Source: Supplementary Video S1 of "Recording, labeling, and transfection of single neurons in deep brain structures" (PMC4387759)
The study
The authors develop ways to record the electrical activity of a single rat neuron and then deliver dye or plasmid DNA to it through the same glass pipette, in brain slices and in anaesthetised rats.

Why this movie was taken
It accompanies the tests of constant-current electroporation in acute brain slices (250 µm, Sprague-Dawley rat pups, postnatal day 2-8; brain region not stated for this cell). A recording pipette (tip about 1 µm) holding 1% tetramethylrhodamine-dextran, a fluorescent dye of MW 3000, is placed against a spontaneously active neuron under optical guidance. The electroporation stimulus is 100 current pulses of 150 nA, 1 ms each, at 200 Hz (0.5 s). Single grey-scale view: the file opens in transmitted light (the rig used differential interference contrast) and ends in fluorescence, where brightness reports the dextran. A late frame is printed "7 minutes"; its zero point, the frame interval and the scale are not given.

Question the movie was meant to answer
Where is the dye before and after the current pulses, and does its distribution change over the following minutes?

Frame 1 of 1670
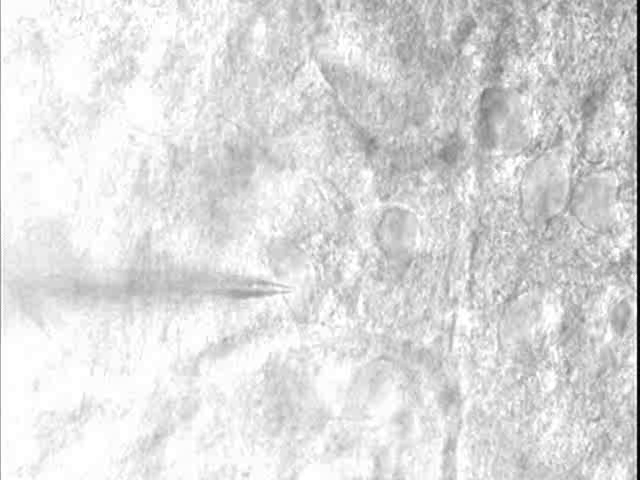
The system is a living slice of neonatal rat brain, in which neurons lie embedded in a dense neuropil of dendrites, axons and glial processes. Transmitted light picks out several somata as smooth, rounded outlines against this granular felt, some lying side by side, and these intact contours suggest cells that survived slicing, though shape alone cannot prove health.

Each neuron is sealed by a lipid membrane whose ion gradients power its spontaneous spikes, and which a bulky, hydrophilic 3-kDa dextran cannot readily cross. The pipette, tapering to a fine tip within the tissue, serves first as an extracellular electrode that detects those spikes. The 150 nA pulses should then drive the membrane facing the tip far beyond its normal voltage, opening transient pores through which dextran can enter. If the membrane reseals, dye should stay inside and diffuse through the soma and into its processes; if it does not, dye should leak away.

The tip already reaches into the outline of a faint, low-contrast profile, broad at one end and tapering at the other, so this is probably the target, with the glass lying on or pressed into it. One view cannot show how closely glass and membrane touch. Dextran is not reported in transmitted light, so its starting distribution is still unknown, and firing cannot be seen here.

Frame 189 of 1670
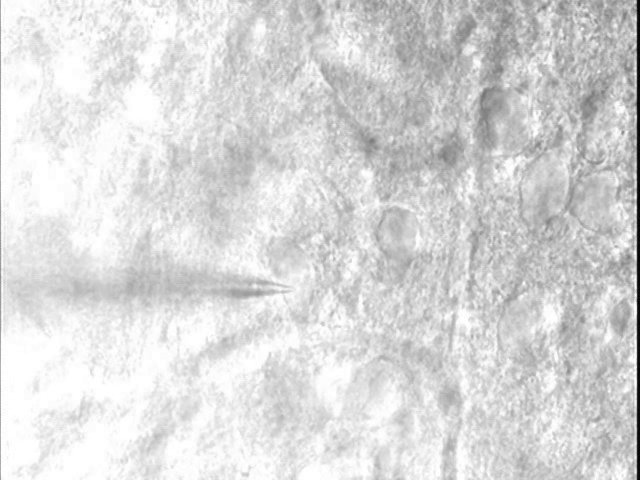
The slice and the pipette hold still through this interval. The tip keeps its place within the outline of the faint tapered profile, with no advance or drift relative to it or to the neighbouring somata, so the pipette is parked, not approaching. A stable gap between tip and membrane matters here because it sets both the size of the recorded spikes and how much of the later current crosses the membrane.

The surrounding somata keep their size and smooth outlines, with no swelling or blebbing that would point to osmotic failure or a torn membrane, at least over this stretch, whose real duration is unknown. Nothing here shows that pulses have been given. Pores would be far too small to see in transmitted light, and the dextran remains unreported, so its location before the pulses is still open.

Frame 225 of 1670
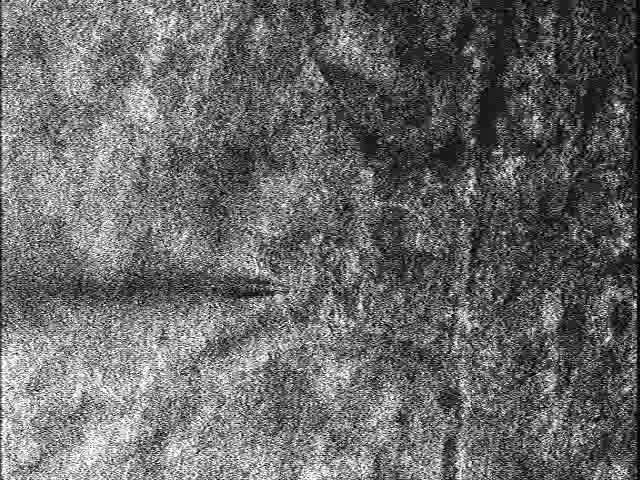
The neurons and neuropil show no response of their own in this interval. The whole field dims in steps, rebounds once as if the camera compensates, and then falls quickly and turns grainy; these changes are far too uniform for a tissue reaction, and the pipette and surrounding landmarks stay in register. The transmitted light is probably being turned down so that weak dextran emission can be detected. The fading of the soma outlines therefore reflects lost contrast and added noise, not cells lysing or shrinking.

The pipette shaft still appears as a dark silhouette, so residual transmitted light dominates and the dextran inside it is not yet clearly reported. A small brighter patch lies just at the tip, where dye escaping by diffusion would be most concentrated, but it barely exceeds the noise and could be ordinary tissue texture. No soma stands out as filled. That fits a membrane still excluding the dextran, but cannot establish it, and nothing shows whether the pulses have been delivered.

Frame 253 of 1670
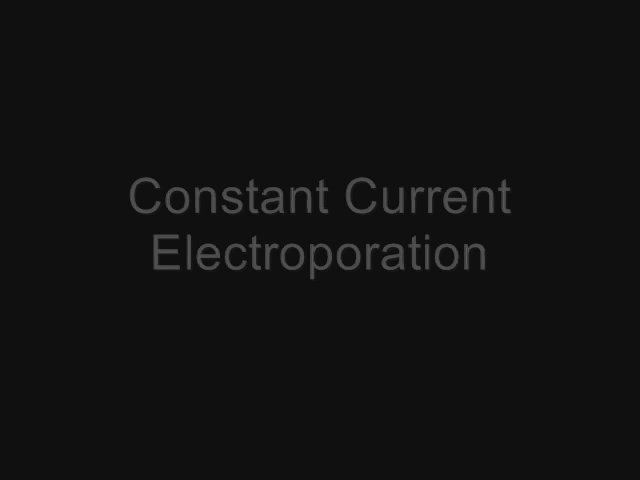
The neuron's state cannot be read over this interval: the transmitted light goes out, the slice and pipette vanish together into a dark camera view, and a title card announcing constant-current electroporation then replaces it. The title names the coming step and does not show that pulses have been delivered.

The dark camera view is not good evidence that the membrane is excluding dextran. The pipette holds 1% dye, roughly 3 mM, and should glow if the fluorophore were being excited and detected well, yet neither its shaft nor its tip is visible. Probably the excitation light was still off, or the camera gain was too low, so a dye-filled soma could have been missed too. The few bright points that remain there are single fixed pixels, not labelled cells.

The small patch at the tip noted earlier disappears with the transmitted light, so it was more likely tissue texture than escaping dextran. Where the dye sits before the pulses remains unknown.

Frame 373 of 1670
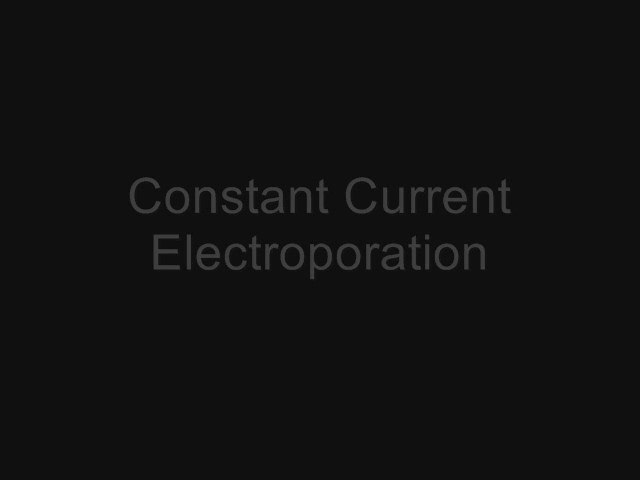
The neuron is not shown in this interval: a title card replaces the slice, brightens, holds and fades, so no change in the cell, the membrane or the dextran can be read from it. The plain background lacks even the camera's fixed bright pixels, so it is not a dark fluorescence image and says nothing about whether the pipette or a soma is glowing.

The card also gives no measure of experimental time. The pulse train lasts only 0.5 s, so it could fall within an edit, or the next view could still precede it. If that view shows dye confined to the pipette, the neuron's membrane was probably still excluding the dextran; a soma already filled would mean entry happened unseen.

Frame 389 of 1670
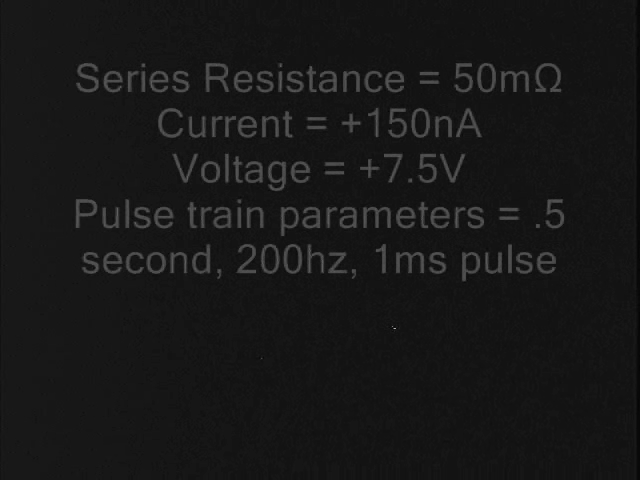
The neuron gives no readable response here: the live camera view returns behind a caption listing the pulses, with its fixed bright pixels but no glowing pipette or soma. Dextran is therefore still unreported, inside or outside the cell, and the caption does not show that current has flowed.

The caption does clarify the stimulus. Its "50 mΩ" must mean 50 MΩ, since 150 nA across that gives the stated 7.5 V. Most of this voltage drops inside the narrow pipette tip, so the membrane feels only a fraction, probably larger if close contact confines the current. Positive current leaving the tip should hyperpolarize the facing membrane, making it the likeliest site for pores. Holding current constant keeps the delivered dose steady if tip resistance changes. Each 1 ms pulse is followed by 4 ms of rest, so the membrane is driven for only 0.1 s in total, which probably limits damage and favours resealing.

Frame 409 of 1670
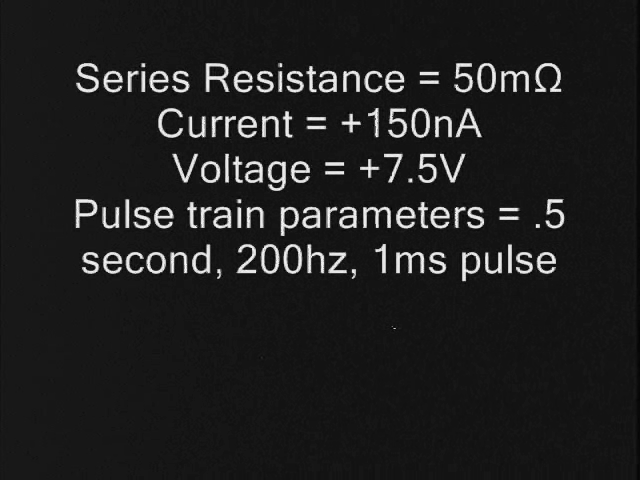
The neuron shows no visible response over this interval. Only the caption brightens over the dark camera view, and neither a soma nor the pipette emerges, so the frames still do not show where the dextran lies or whether current has flowed. The continued absence of a glowing pipette means that a dark soma cannot be taken as proof of an intact, dye-excluding membrane.

The dextran's net charge is not given, and that matters for delivery. Positive current would push a cationic dextran out of the tip and pull an anionic one back, although electro-osmotic flow along the negatively charged glass would probably carry solution outward in either case. Pores alone would therefore not guarantee filling: dye must also reach the facing membrane and cross before the pores reseal.

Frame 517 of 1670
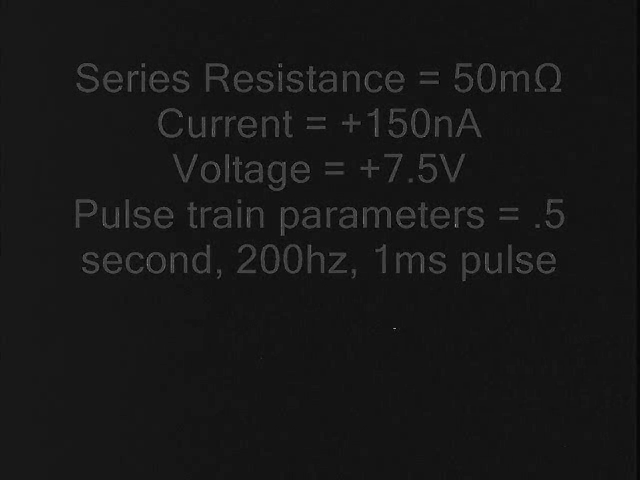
The neuron again gives no readable sign of change: the caption holds, then fades over the same dark camera view, and no glowing soma, process or pipette emerges beneath it. With the dye-loaded pipette still unseen, this darkness cannot tell an intact, dye-excluding membrane from a filled cell whose fluorescence is not being detected, and the caption's fading does not mark the moment of the pulses.

What to expect next depends on how quickly dye moves once inside. A 3-kDa dextran in cytoplasm probably diffuses at some tens of square micrometres per second, so it should cross a soma roughly 10 µm wide within a second or so, but take minutes to spread 100 µm along a dendrite. If entry succeeds, the soma should therefore brighten first, with distal processes lagging, whereas dye merely ejected outside should form a halo that thins into the extracellular space.

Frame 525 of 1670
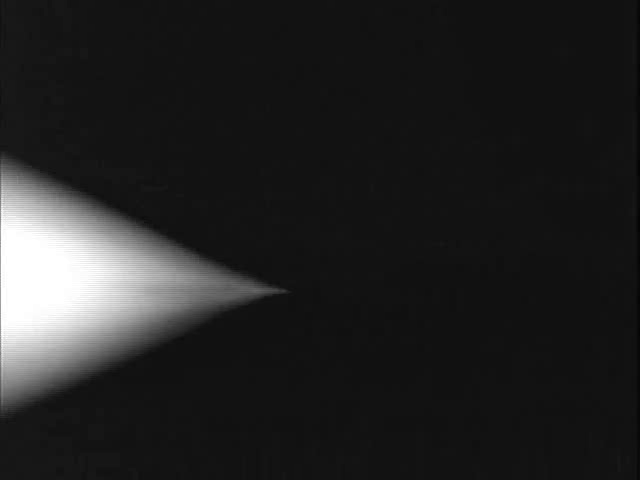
The neuron is still excluding the dextran, as far as this view can show: the dye now fluoresces brightly inside the pipette and stops at its tip, with no filled soma or process beyond. The glow appears all at once along the whole shaft, so excitation light has been switched on or unblocked; dye has not flowed in. This supports my suspicion that the dark views before it could not report dextran.

The dimming toward the tip probably reflects the narrowing column of dye, not a lower concentration. No halo surrounds the tip, so passive leakage is slight: dye escaping a 1 µm opening would dilute steeply within a few micrometres and diffuse away through the extracellular space. A faintly labelled cell could still be missed beside so bright a shaft. This is most likely the baseline before the pulses, with the membrane intact, though nothing marks their timing.

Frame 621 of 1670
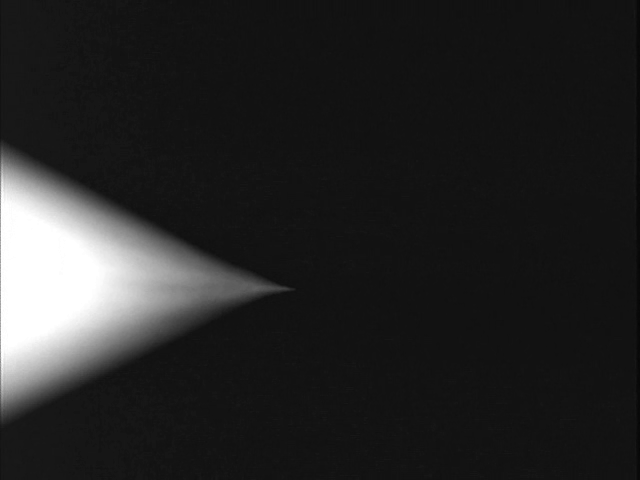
The neuron still shows no dextran uptake. The dye stays inside the pipette up to its tip, and neither a soma nor a process emerges beyond it. The pipette's glow rises slightly at the start and then holds steady, which fits the excitation or exposure settling rather than dye moving.

This steadiness strengthens the case for a pre-pulse baseline. A soma with a persistent membrane leak beside roughly 3 mM dye would be expected to brighten progressively, because its cytoplasm would trap or accumulate dextran. Dye escaping outside the cell would instead keep thinning through the narrow extracellular space, so the absence of a growing halo shows only that any outflow is too slow to build up detectably. Endocytosis could also carry in some dextran, but probably too slowly and in too small an amount to show here. A faint fill could still be missed, and nothing yet shows that the pulses have been given.

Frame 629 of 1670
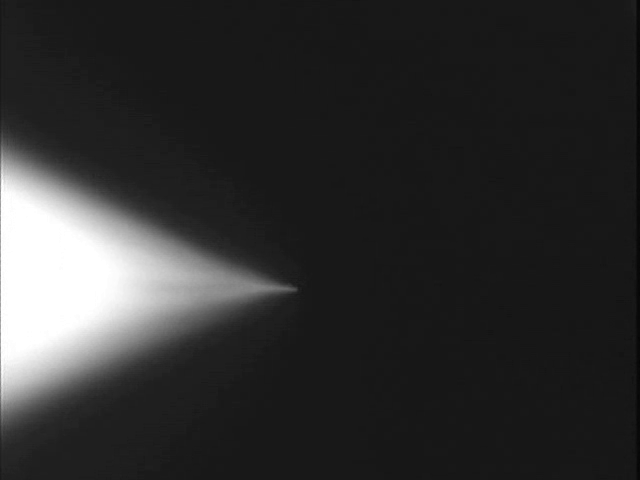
The neuron still shows no dextran uptake: no soma or process lights up beyond the tip, so nothing yet indicates that pores have opened and let dye through. What changes is the pipette, whose glow brightens and spreads while the dark surroundings lift slightly, even far from it. Dye released at a 1 µm opening would instead brighten the tissue locally, as a halo or a filled cell.

The shaft's edges soften while the last stretch of the tip becomes more distinct, probably because the focus has moved closer to the tip's depth, perhaps with higher gain or an edit between recordings. Pulse-driven flow could also push concentrated dye into the tip, but would not explain the broad change along the shaft. The brighter tip is therefore weak evidence of ejection. Whether the pulses have begun remains open, and a faint early fill could be hidden by the pipette's glare.

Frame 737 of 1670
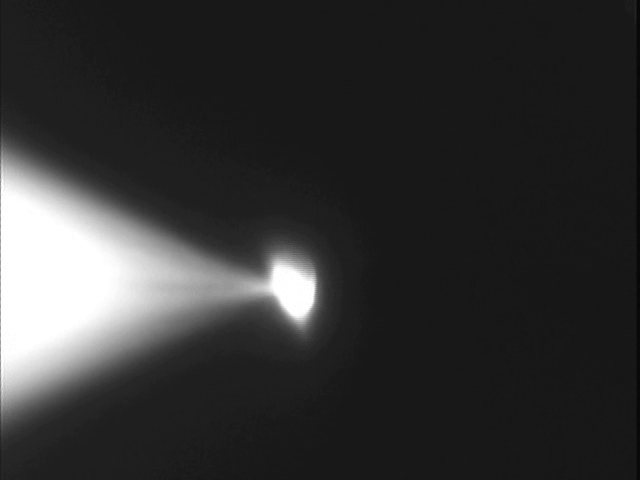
The neuron at the tip has almost certainly just been porated and is filling with dextran. The dye stayed confined to the pipette for most of this interval; then, only a few frames before its end, a speck lit up at the tip and spread within several frames into a compact, intensely bright body. The shaft's glow hardly changed, so this is dye moving, not stronger illumination. The steady tip beforehand also makes my suggestion of possible ejection in the last note unlikely.

The current probably opened pores in the facing membrane, and electro-osmotic flow or electrophoresis drove dye through. The body lies within the outline of the faint tapered profile seen in transmitted light, and its angular, fairly sharp edge, tapering at the same end, fits cytoplasm bounded by a membrane better than a round cloud spreading outside, although saturation exaggerates its edges. Line-by-line striping at its margins suggests brightness was still changing within a single video frame.

The faint surrounding halo may be scattered light or some dye ejected outside. No dendrite is clearly filled yet, and resealing is untested: retention after the pulses will decide it.

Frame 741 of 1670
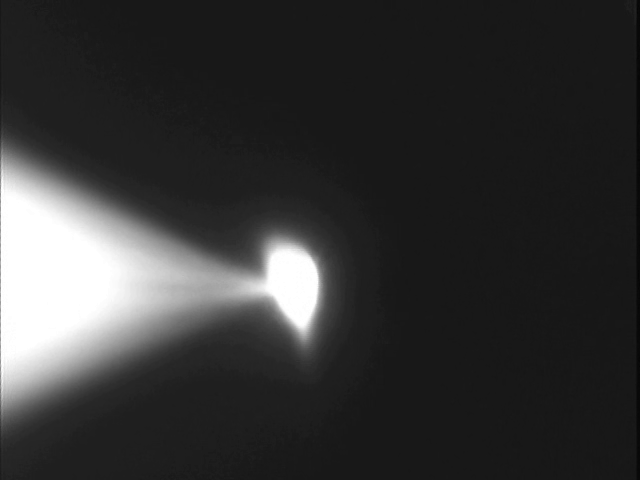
The neuron is taking up dextran very quickly, and the dye is now filling out the soma and starting into what is probably the base of a process. The bright body expands most in the first frame step and then more slowly. Its growth is lopsided: the side facing away from the pipette barely moves, while the rounded end fills out and the tapered end lengthens into a faint streak. Dye ejected into the extracellular space should spread more evenly, so this shape strengthens the case for cytoplasm enclosed by membrane.

The slowing probably means dye has reached most of the soma's boundary, although saturation hides concentration differences inside and makes a brightening edge look like an advancing one. The pulse train may still be running, with current driving dye through open pores, as diffusion carries it onward. The surrounding glow also widens slightly, which could be scatter from the brighter soma or a little dye escaping outside.

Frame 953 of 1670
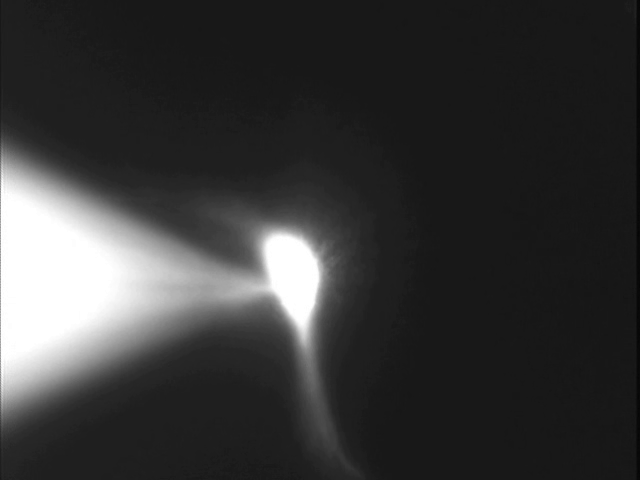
The neuron is now passing dextran from its soma into its processes, which confirms that the dye is in cytoplasm. The faint streak at the tapered pole has become a long, curved process, probably a primary dendrite, lit to the edge of the field within roughly the first half of the interval. It fills in order: the stretch near the soma reaches half its brightness about 25 frames after the first speck of dye, the stretch at the edge of the field only after about 130. The near part then levels off while the far part is still climbing, as expected for diffusion from a filled soma. It stays brightest at its base, although tapering and tilt out of focus could add to that gradient.

A fainter, blurred process emerges at the opposite pole, running back beside the pipette, and fine hair-like extensions appear on the side away from the tip. These may be thin dendrites or filopodia of an immature neuron; they are being revealed by dye, not growing.

The soma finishes filling early and keeps its outline without swelling or blebbing. Its saturated core then shrinks by about 5%, which fits dye moving on into the processes, though slight leakage or bleaching could do the same. The halo widens only faintly. That fits retention after resealing, but the tip is still in place, so slow resupply remains possible.

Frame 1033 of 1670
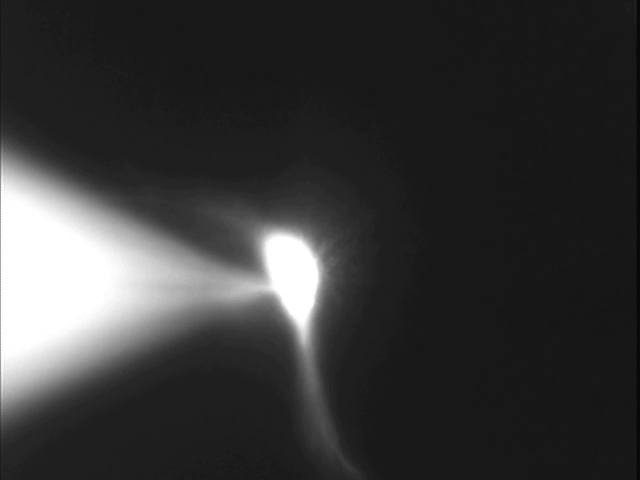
The neuron keeps its dextran and is still redistributing it slowly. The far part of the curved process, near the edge of the field, brightens by about 10% over this interval, while the stretch next to the soma dips by 2-3% and the soma's saturated core shrinks by a similar amount. The soma's outline, the fine extensions and the surrounding halo look unchanged.

The process is the better gauge because, unlike the soma, it is not saturated. Continued entry from the tip through open pores should brighten it along its whole length, while a leaking membrane should dim it and feed the halo. Neither is seen: the near part falls slightly as the far part gains, which fits diffusion evening out a fixed load of dye inside a membrane that has probably resealed. The slow resupply I left open is therefore less likely, although a balance between leak and resupply could look similar, and a small drift of focus could contribute, since the pipette's glow also slips by about 2%.

The fast phase of spread within view is over. Much of the remaining fall in brightness along the process probably comes from its tapering and its tilt out of focus.

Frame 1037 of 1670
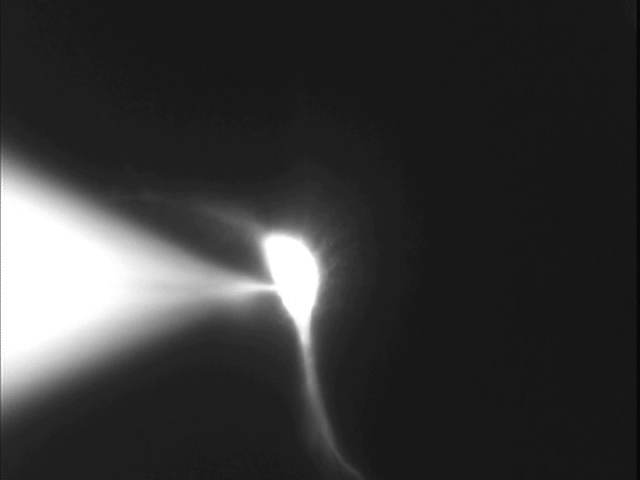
The neuron itself probably does not change here; the focus moves closer to its plane and shows how far the dextran has already reached. Within a few frames the pipette's edges draw in, its tip sharpens to a thin line meeting the soma, and the curved process narrows and becomes crisp right to the edge of the field. Dye movement would not sharpen the glass and the cell together.

The process at the opposite pole can now be followed much farther back beside the pipette, so dextran fills at least two processes from opposite ends of the soma, giving the cell a roughly bipolar look in this plane. Some of this dye could have arrived recently, since elapsed time is unknown.

The distal part of the curved process is clearer than before, supporting my view that defocus caused part of its fade. The soma's slightly trimmer outline likewise reflects less blur, not shrinkage. The tip still touches the cell, so retention without the pipette remains untested.

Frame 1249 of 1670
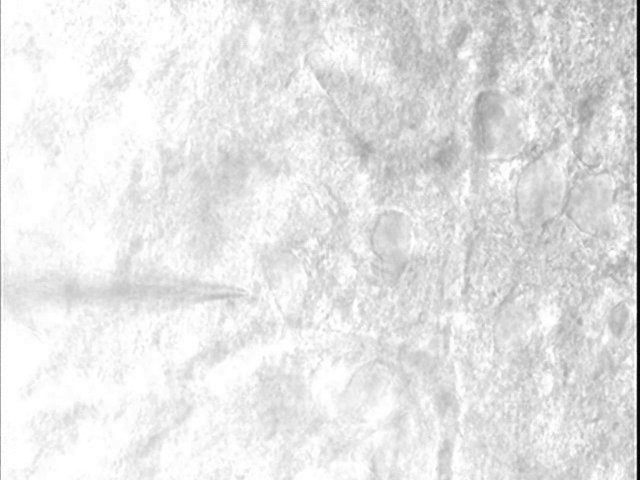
The neuron appears to have survived several minutes after dye entry with its soma still in place. Where the filled cell shone, transmitted light now shows a faint rounded profile tapering at the same pole, which supports my early guess that the profile at the tip was the target. It shows no obvious swelling, blebbing or collapse, as failed resealing and uncontrolled ion and water entry might cause, although its low contrast makes this a weak test. Neighbouring somata also keep smooth outlines.

The caption reads "5 minutes", probably counted from the pulses, though its zero point is not given. The pipette has been drawn back: its tip, which reached into this profile in the opening view, has retreated by almost one soma width and now ends clearly short of the cell, whose near edge is exposed. The retreat was not filmed; the tip is already back when this view opens. The surrounding tissue has shifted slightly the same way, by roughly a tenth of a soma width, with the target moving a little more, so the slice probably relaxed as the glass withdrew. A small dark body, not seen there before, lies against the shank just behind the tip, perhaps cell material or debris.

Nothing further changes while this view holds. Dextran is not reported here, so its retention must await fluorescence; with the tip clear of the soma, a still-bright cell would argue strongly for resealing.

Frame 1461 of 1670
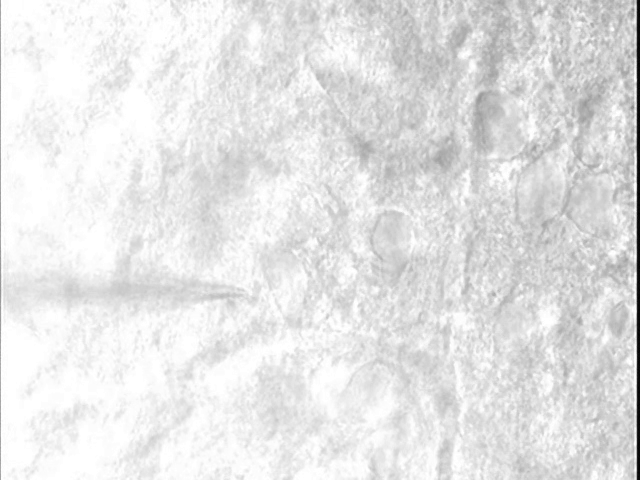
The neuron and its neighbours show no visible change over this interval. The faint tapered profile beyond the pipette tip, probably the filled cell, keeps its outline, the surrounding somata stay smooth, and slight flicker in contrast comes and goes without any lasting swelling, shrinkage or blebbing.

This fits a neuron that has resealed its membrane and is holding its volume, which requires ion pumps to keep pace with whatever sodium and water entered through the pores. It is weak support, though: the frame interval is not given, this stretch may last only seconds, and failing volume control often takes minutes to show. A small persistent leak of dextran would also leave no trace in transmitted light.

The withdrawn tip holds still, with the gap to the soma unchanged, so the cell is neither being pulled along nor approached again. Whether the dye is still inside the cell remains to be shown by fluorescence.

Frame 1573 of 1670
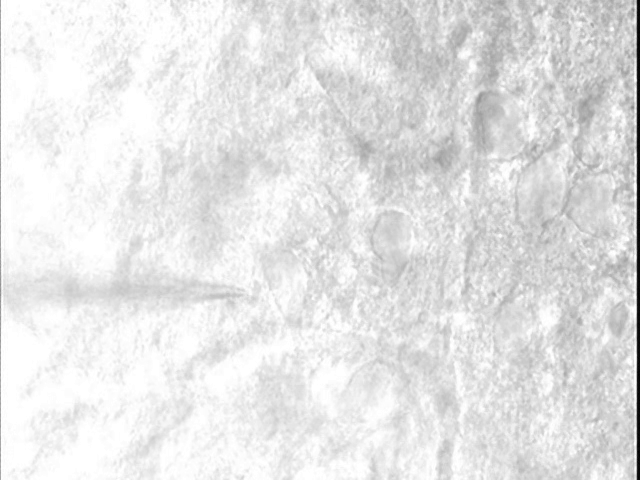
The neuron shows no visible change over this interval: the faint tapered profile beyond the pipette tip, probably the filled cell, keeps its outline, and neighbouring somata stay just as smooth, with only slight contrast flicker that comes and goes. The tip also stays put, so neither retraction nor tissue drift is under way.

This stability argues against rapid swelling from membrane left open by the pulses, but it adds little to the case for resealing, because the real duration is unknown. My earlier statement that the cell appears to have survived should be read narrowly: an intact outline does not show that it still holds a resting potential or fires, and a slowly dying neuron can keep its shape for a time. Dextran remains unreported in transmitted light, so retention is still to be tested by fluorescence.

